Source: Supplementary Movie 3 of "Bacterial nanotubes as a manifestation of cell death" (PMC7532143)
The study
The authors examine bacterial nanotubes, membranous tubes reported in Bacillus subtilis and other bacteria, and ask under what conditions they form and what they do, using fluorescence and electron microscopy.

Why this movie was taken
It is a close view of wild-type B. subtilis (strain LK1432) prepared by the P-GLG method: cells in liquid PBS between a poly-L-lysine-coated slide and coverslip, with about 80 kPa pressed on the coverslip for 10 s. Time zero is the start of microscopy, typically about 30 s after the coverslip is added. Left panel: phase contrast, in which cell darkness reflects how dense the cell contents are. Middle: membranes stained with Nile Red (red). Right: merge of the two. One image per minute, 16 frames, printed clock 0 to 15 min. No scale bar is visible in the frames supplied. No cell-death stain is shown.

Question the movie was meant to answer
What do the cells and their stained membranes look like over 15 min after this preparation, and if any membrane structures outside the cell outline are present, what is their form along their length and at their ends?

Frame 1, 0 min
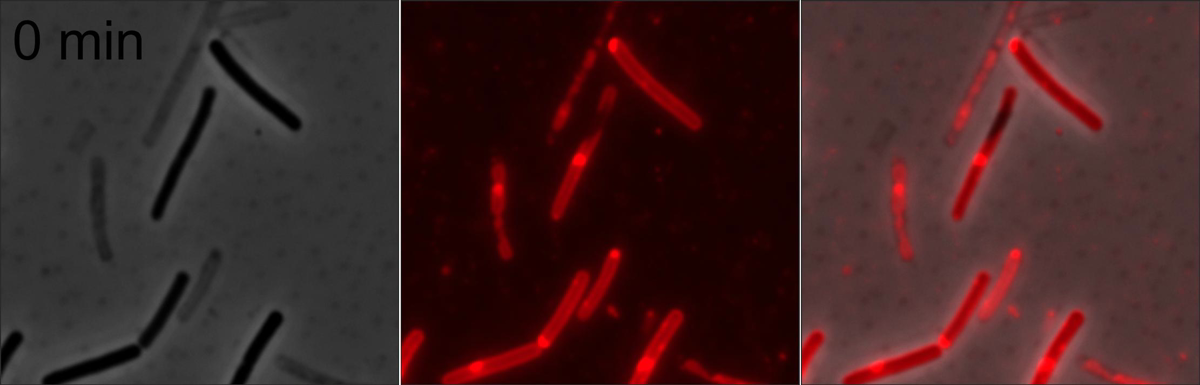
Bacillus subtilis is a rod with one cytoplasmic membrane inside a thick peptidoglycan wall. Turgor, typically around ten atmospheres or more, presses that membrane against the wall, so a membrane tube can emerge only where the wall is breached or opened, for instance by the cell's own wall-cutting autolysins. Nile Red partitions into lipid and reports where membrane lies, while phase darkness reports whether the cytoplasm is still dense. The experiment asks what the membrane does after the cells have been pressed in PBS, a buffer without nutrients, and whether any tubes come from intact or from failing cells.

The population is already mixed. Several rods are phase-dark and so retain their contents; they show fairly continuous envelope staining and bright bands between sister compartments, where a septum stacks two membranes. One dark rod stains much more weakly in one half, which I cannot yet explain. Other rods are pale ghosts that have lost much of their cytoplasm, probably by lysis, though no death stain confirms it. Their membrane remains, clumped and narrowed in some but still smooth in the one beside the dark pair. Small membrane specks, possibly debris or vesicles, lie outside cells. I see no clear tube yet, so this is the baseline.

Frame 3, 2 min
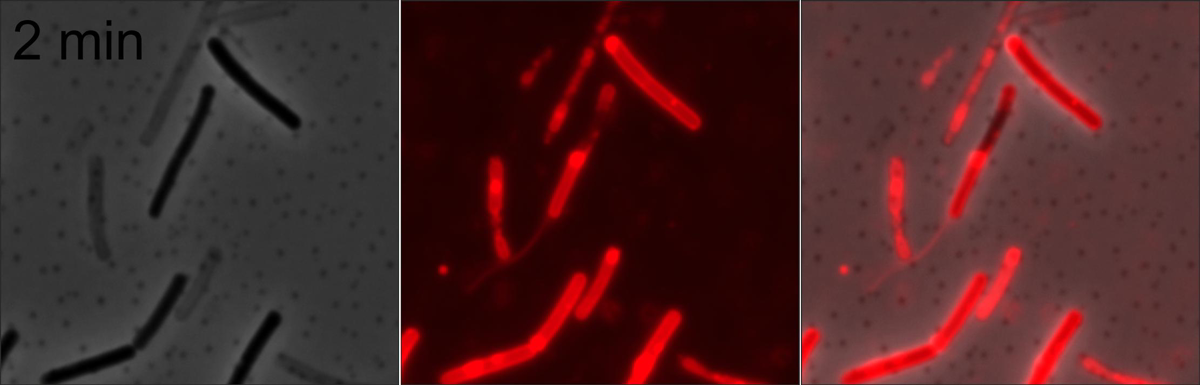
A cell that still looks loaded with cytoplasm has now put membrane outside its wall. A thin Nile Red-stained tube runs from the free pole of the dark rod with the weakly stained half, leaving the well-stained compartment. It is smooth, gently curved and much dimmer than the cell, about four-fifths as long as the whole rod, and fades out with no resolvable swelling at its tip. It passes the lower pole of the clumped ghost, but I cannot tell contact from crossing.

No tube was evident at 1 min, so extrusion probably took under a minute. Focus also shifted, though, and a faint smear already lay below that pole, so an existing tube coming into view is not excluded. My guess is that a local wall opening let turgor push lipid out while most of the cytoplasm was still inside. The rod is still dark, but both halves already look slightly paler than at 1 min, so leakage may be starting as the tube appears; the focus shift makes that provisional. Staining brightened in nearly every cell, so this is no sign of new membrane, but the weakly stained half dimmed instead, so it may be losing more membrane.

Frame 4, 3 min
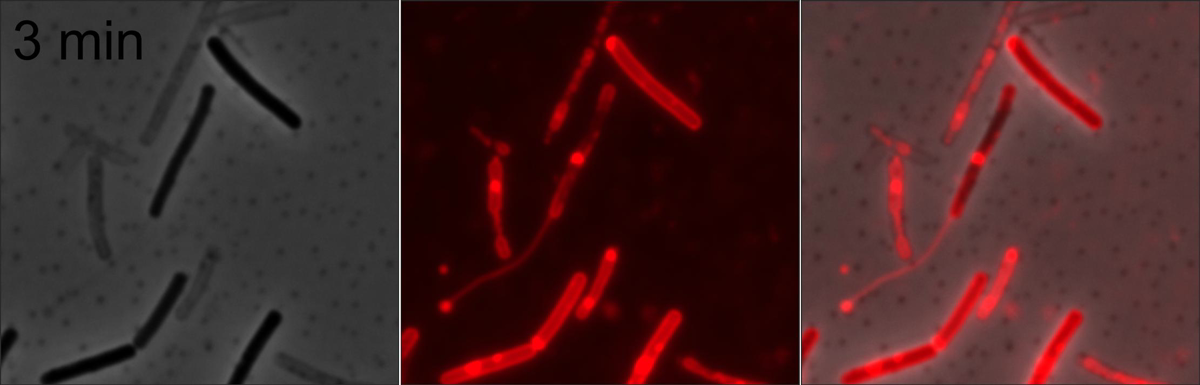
The parent compartment appears to be feeding its own membrane into the tube. In one minute the tube has lengthened by roughly a quarter, to slightly more than the rod's length, and now ends in a bright bulb where no speck lay before. Meanwhile, the compartment it leaves has lost about 40% of its Nile Red signal and become patchy, with a bright spot remaining at the septum. The neighbouring dark pair has dimmed by only about 15%, so bleaching cannot explain most of it. Lipid probably flowed out through the pole and accumulated at the tip, as a vesicle or folded membrane. My earlier "no resolvable swelling" no longer holds, though better focus may have helped reveal the bulb.

Both halves of the rod are now visibly paler than at the start, while the densest rod stays nearly black. The cell is therefore already losing some cytoplasm as the tube grows, although much remains inside. A rod cut by the field edge loses a similar share of its stain with no tube in view, so envelope depletion may not be unique to this cell. A pale fragment now beside the clumped ghost probably drifted there. The ghost beside the dark pair has gathered membrane into a new spot near its lower end.

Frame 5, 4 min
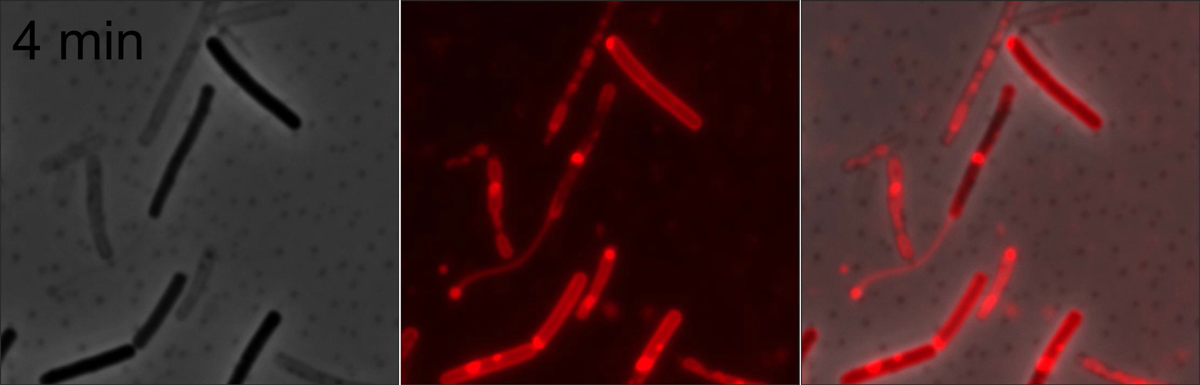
The tube has stopped lengthening and now behaves as a soft tether. Its base stays at the pole of the dark rod, while the outer part bends more sharply and the bulb swings back toward the cell. Traced along its curve, the tube is about a tenth shorter, so retraction may have begun, although tilt out of focus could explain the difference. The neighbouring speck did not move, so this is not stage drift, and the bulb's shift with the tube supports a real attachment at the tip. Most of the tube is therefore probably not stuck to the glass and is moved by Brownian motion or slight flow.

Extrusion was fast and then stalled, perhaps because the driving pressure or the available lipid ran low. Falling pressure is plausible because both halves of the parent stay paler than at the start, as if contents are seeping out, although I cannot see the route. In the dark pair, the compartment beside the ghost has also paled a little, while its sister remains nearly black. The fragment beside the clumped ghost has pivoted, as loose debris would.

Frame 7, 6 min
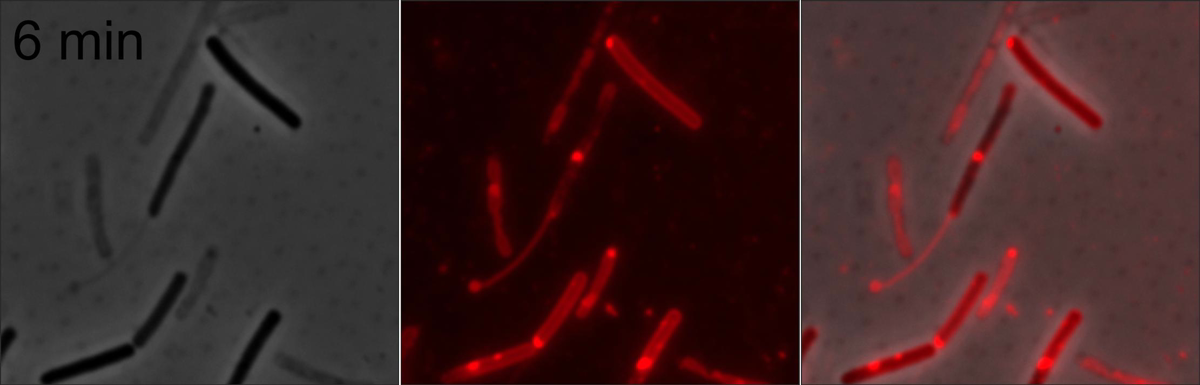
The tube is now retracting toward the leaking rod while keeping its bulb. In both minutes the bulb moved closer to the pole, and the tube, traced along its curve, lost roughly 15% of its length as its sharp outer bend relaxed into a smooth arc. Straightening alone would have carried the tip outward, so tension in the membrane is probably shortening it. The cell and bulb do not brighten, but the tube itself holds its Nile Red signal while the other cells dim, so some lipid may stay in a thickening tube; sharper focus could also explain this. The tube and bulb are now faintly visible in phase contrast too, which makes tilt a weaker explanation for the shortening.

A gap separates the tube from the clumped ghost's lower pole, so I see no bridge between them and the earlier near-contact was probably just passing by. The parent rod is still fairly dense but paler than at the start, with its septal spot bright. A second, much fainter membrane filament now runs out from the junction of the dark pair. It is barely above background, so I call it a probable tube. The loose fragment has left the clumped ghost.

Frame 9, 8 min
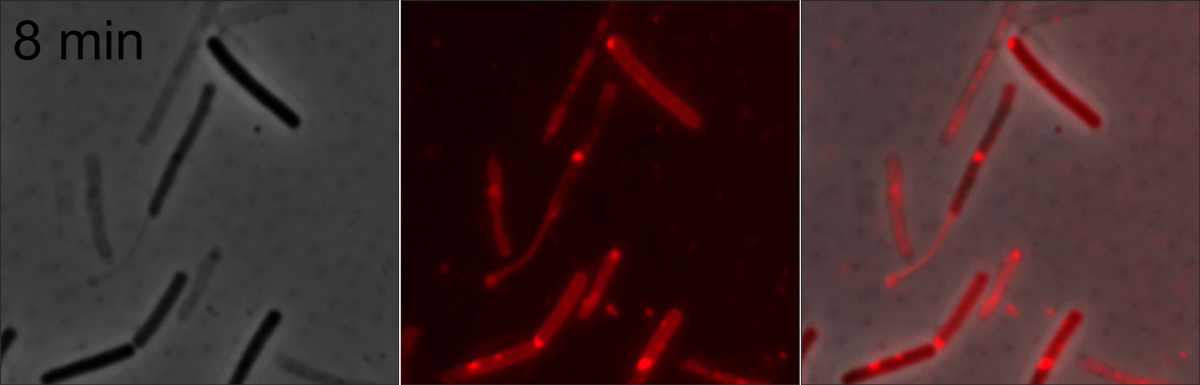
The parent cell keeps losing cytoplasm while its tube continues to shorten. The tube-bearing rod, both halves included, is visibly paler in phase contrast than at 6 min, while the densest rod keeps its density, so a focus or illumination change is unlikely. This continues a loss already visible at 3 to 4 min, as contents probably leak gradually through a damaged envelope. The tube could be one route, but no outflow is visible and a separate breach is possible. The half without the tube fades too, suggesting that it is also compromised; its weak staining at the start may have been an early sign. The compartment of the dark pair beside the ghost and the rod at the field edge also pale, so leakage is not limited to this cell.

The tube lost another 15% or so of its length, in similar steps each minute, and its bulb moved toward the pole without detaching. Falling turgor would let membrane tension shorten the tube, though paling and retraction here are only coincident. Bulb and parent envelope do not brighten, while the tube keeps its signal as other membranes bleach. A faint arc of membrane now also bows out from the dark pair's junction along its denser compartment, beside the filament already there, so this pair probably bears tubes as well.

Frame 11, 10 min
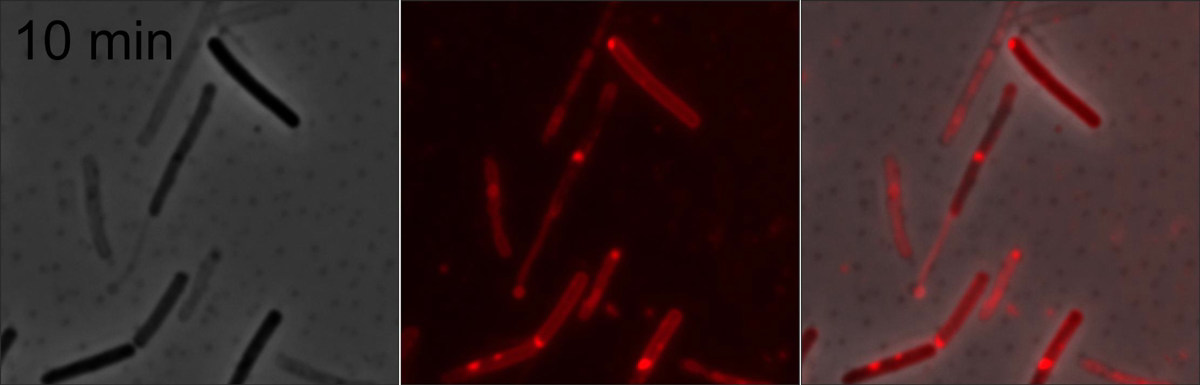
The tube remains anchored to the failing cell while its outer end moves freely. Over two minutes the bulb swings from beside the clumped ghost toward the dark pair, and the tube goes from a smooth arc to almost straight, mostly after 9 min. Neither neighbour moves with it, which argues against a bridge to either cell and for a free end swayed by flow or thermal motion.

Traced along its curve, the tube is only about 6% shorter. Its bulb moves no farther from the pole as the arc opens, so retraction probably continues, but more slowly than the 15% lost in each of the two previous intervals; tilt could add to the difference. The bulb now looks rounder, and a small dark spot in phase accompanies it, but its Nile Red signal does not rise, so better focus explains this more easily than a vesicle gathering lipid.

The parent's two halves pale further while the densest rod stays dark, supporting gradual leakage. Its septum still stains brightly, so losing contents has not dispersed that membrane. The compartment of the dark pair beside the ghost pales too, and a faint filament still leaves that pair's junction.

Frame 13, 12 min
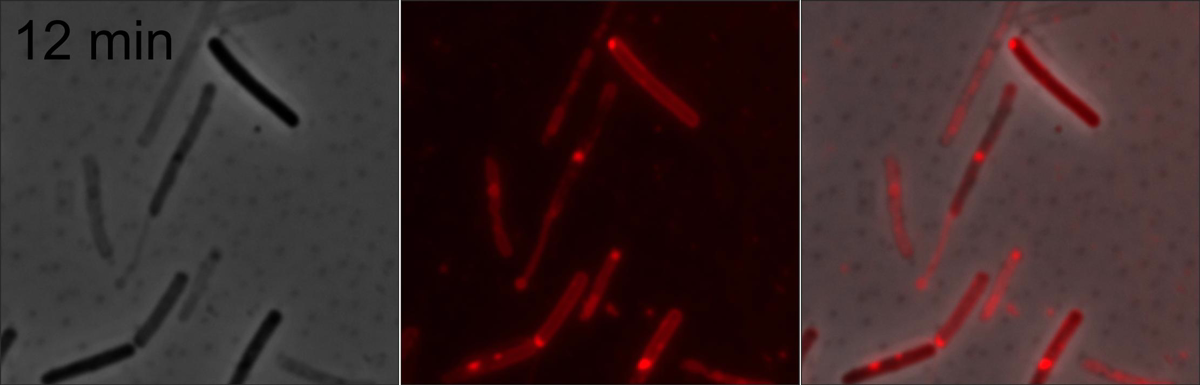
The tube is still being drawn slowly toward its failing parent cell. Over two minutes the bulb moves closer to the pole and the tube loses about a tenth of its traced length. A shallow S-bend forms at 11 min and mostly relaxes by 12, as expected of a soft tether with a free end. The bulb looks no brighter, so it is probably not collecting the retracted lipid, and the parent's envelope does not brighten either. The tube's own signal per unit length holds steady although other membranes have bleached since 3 min, so much of its lipid may remain in a shorter, thicker tube.

The parent pales a little more while the densest rod stays dark, so leakage continues without rapid emptying. In the dark pair, the compartment beside the ghost, which has been fading gradually, is now much paler than its sister, with smooth membrane along its sides. A thin filament at the pair's junction is clearer than before, leaving beneath the denser compartment; its position shifts between frames, as a free tube would. I cannot tell which compartment it comes from, but the leaking one is the likelier source.

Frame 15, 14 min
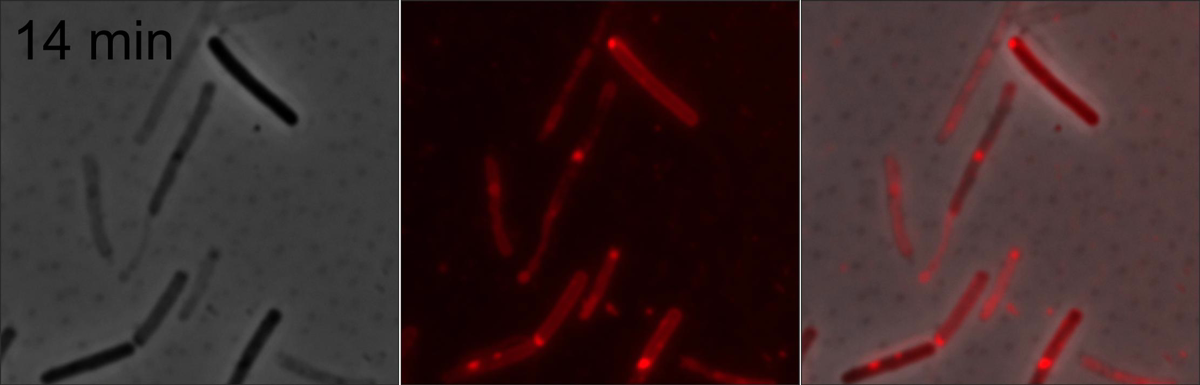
The failing rod keeps drawing in its tube, with no sign that the tube pinches off or reaches another cell. Over two minutes the bulb moves toward the parent pole in two similar steps. The tube loses a little under a tenth of its traced length, close to the previous rate, so membrane tension is probably still shortening it. By 14 min the outer part kinks just behind the bulb and looks slightly uneven there. This could be slack in a soft tether, a small local swelling or movement during the exposure.

The bulb has now stayed attached for over ten minutes, so it is a stable end rather than a vesicle in the act of release. It neither grows nor brightens as the tube shortens, which again argues against lipid draining into it. The parent's phase density falls only slightly, while its septal membrane persists, so any remaining leakage is slow. The dark pair now shows a second membrane strand more clearly: from 13 min a thin arc leaves its junction and bows alongside the denser compartment, separated from that cell's side by a narrow gap. It is probably another tube, fainter and lying close to the cell, although a loosened piece of membrane is possible.

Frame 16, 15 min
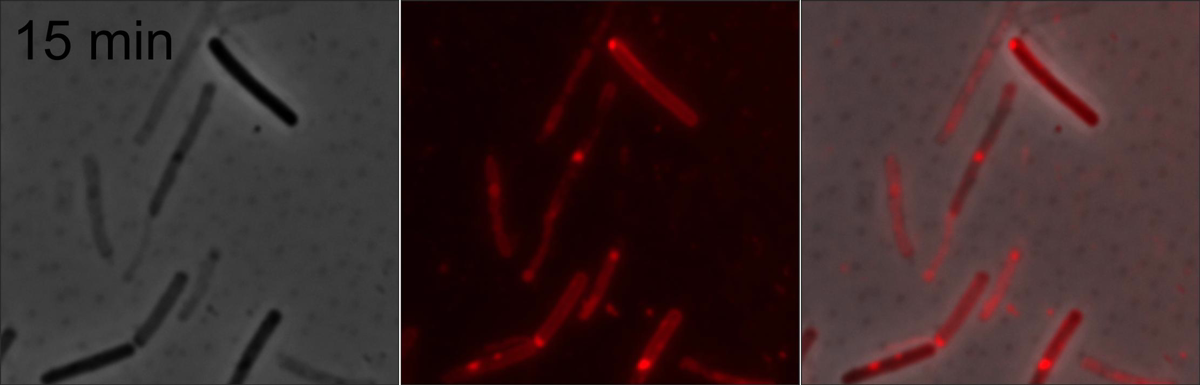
The failing rod draws its tube in a little further, and the tube ends the movie still anchored at the pole and still capped by its bulb. In this last minute the bulb moves slightly toward the pole and the tube loses about 5% of its length, in line with the earlier steps. The kink behind the bulb has mostly smoothed out, so I favour a passing bend or motion blur over a fixed swelling.

The tube is now roughly half as long as its parent, against slightly more than a full cell length at 3 min, yet its stain per unit length has held up while other cells bleached by about half or more. Fast extrusion was thus followed by slow shortening, probably under membrane tension as turgor fell, with much of the lipid perhaps kept in a thicker tube. The parent's halves remain pale without clear further loss, and its septal membrane persists. The dark pair still carries a thin strand beside its denser compartment. The densest rod stays dark and tubeless. In this field, then, the one clear tube and the fainter strands belong to cells that are losing contents, and none visibly joins a separate neighbour, although death is inferred without a viability stain.

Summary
In B. subtilis a rigid wall confines the cytoplasmic membrane, so membrane can leave the outline only where the wall opens. At 0 min the pressed population was already mixed: dense rods beside pale ghosts that still held membrane. By 2 min a dense rod with one weakly stained half had a Nile Red-stained tube at its opposite pole. By 3 min the tube slightly exceeded the rod's length and ended in a bulb, while its parent compartment had lost about 40% of its stain and both halves had begun to pale. Turgor probably pushed lipid out through a local breach, as proposed for vesicles from endolysin-damaged B. subtilis (PMC5589764). From 4 min the tube swayed as a tether anchored at its base and shortened, fast at first and then slowly, to about half the rod's length by 15 min. The parent paled throughout, suggesting slow leakage, while its septal membrane persisted. One compartment of the dark pair paled in parallel, and from 6 to 8 min faint filaments left that pair's junction. The densest rod stayed dark and tubeless.

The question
The movie answers this partly: clearly for one tube's overall form, not for its fine structure. Intact-looking rods keep smooth envelope staining, and ghosts keep uneven membrane. The one clear extracellular tube is continuous and thin, tapers little, and shows no regular beading. It is anchored at a cell pole and capped by a bulb (3 to 15 min); the bulb was not resolved at 2 min. A kink at 14 min mostly smoothed by 15. The tube bends freely and joins no neighbour visibly. Fainter strands at the dark pair are probably tubes too, but their ends are not resolved. The parent was still dense when its tube emerged, yet visibly paler within about a minute, so tube growth and cytoplasm loss overlap. In the companion wide-field movie, tubes become abundant between 7 and 15 min as many cells pale. Death remains inferred, and diffraction hides true diameter.

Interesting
First, the half that stains weakly at 0 min is still dark, whereas the tube-bearing compartment loses stain and density together by 3 min. Envelope loss may therefore precede leakage in one half and accompany it in the other. I am unsure, since early phase images are nearly black and Nile Red responds to its surroundings. A membrane-protein fusion imaged with cytoplasmic GFP and a death stain, at second intervals, would test the order.

Second, the parent's two halves pale together although a bright septal signal lies between them. The septum may be incomplete, or both compartments may be damaged separately; I am unsure. Bleaching GFP in one half of such rods before leakage would show whether they share cytoplasm.

Third, the tube halves its length yet keeps its stain per unit length while other membranes bleach by about half or more. Its total lipid may thus be nearly conserved, with the tube thickening rather than emptying into the cell or bulb. Confidence is moderate, because focus, dye uptake and unequal bleaching could mimic this. Electron microscopy of tubes fixed early and late would test it.

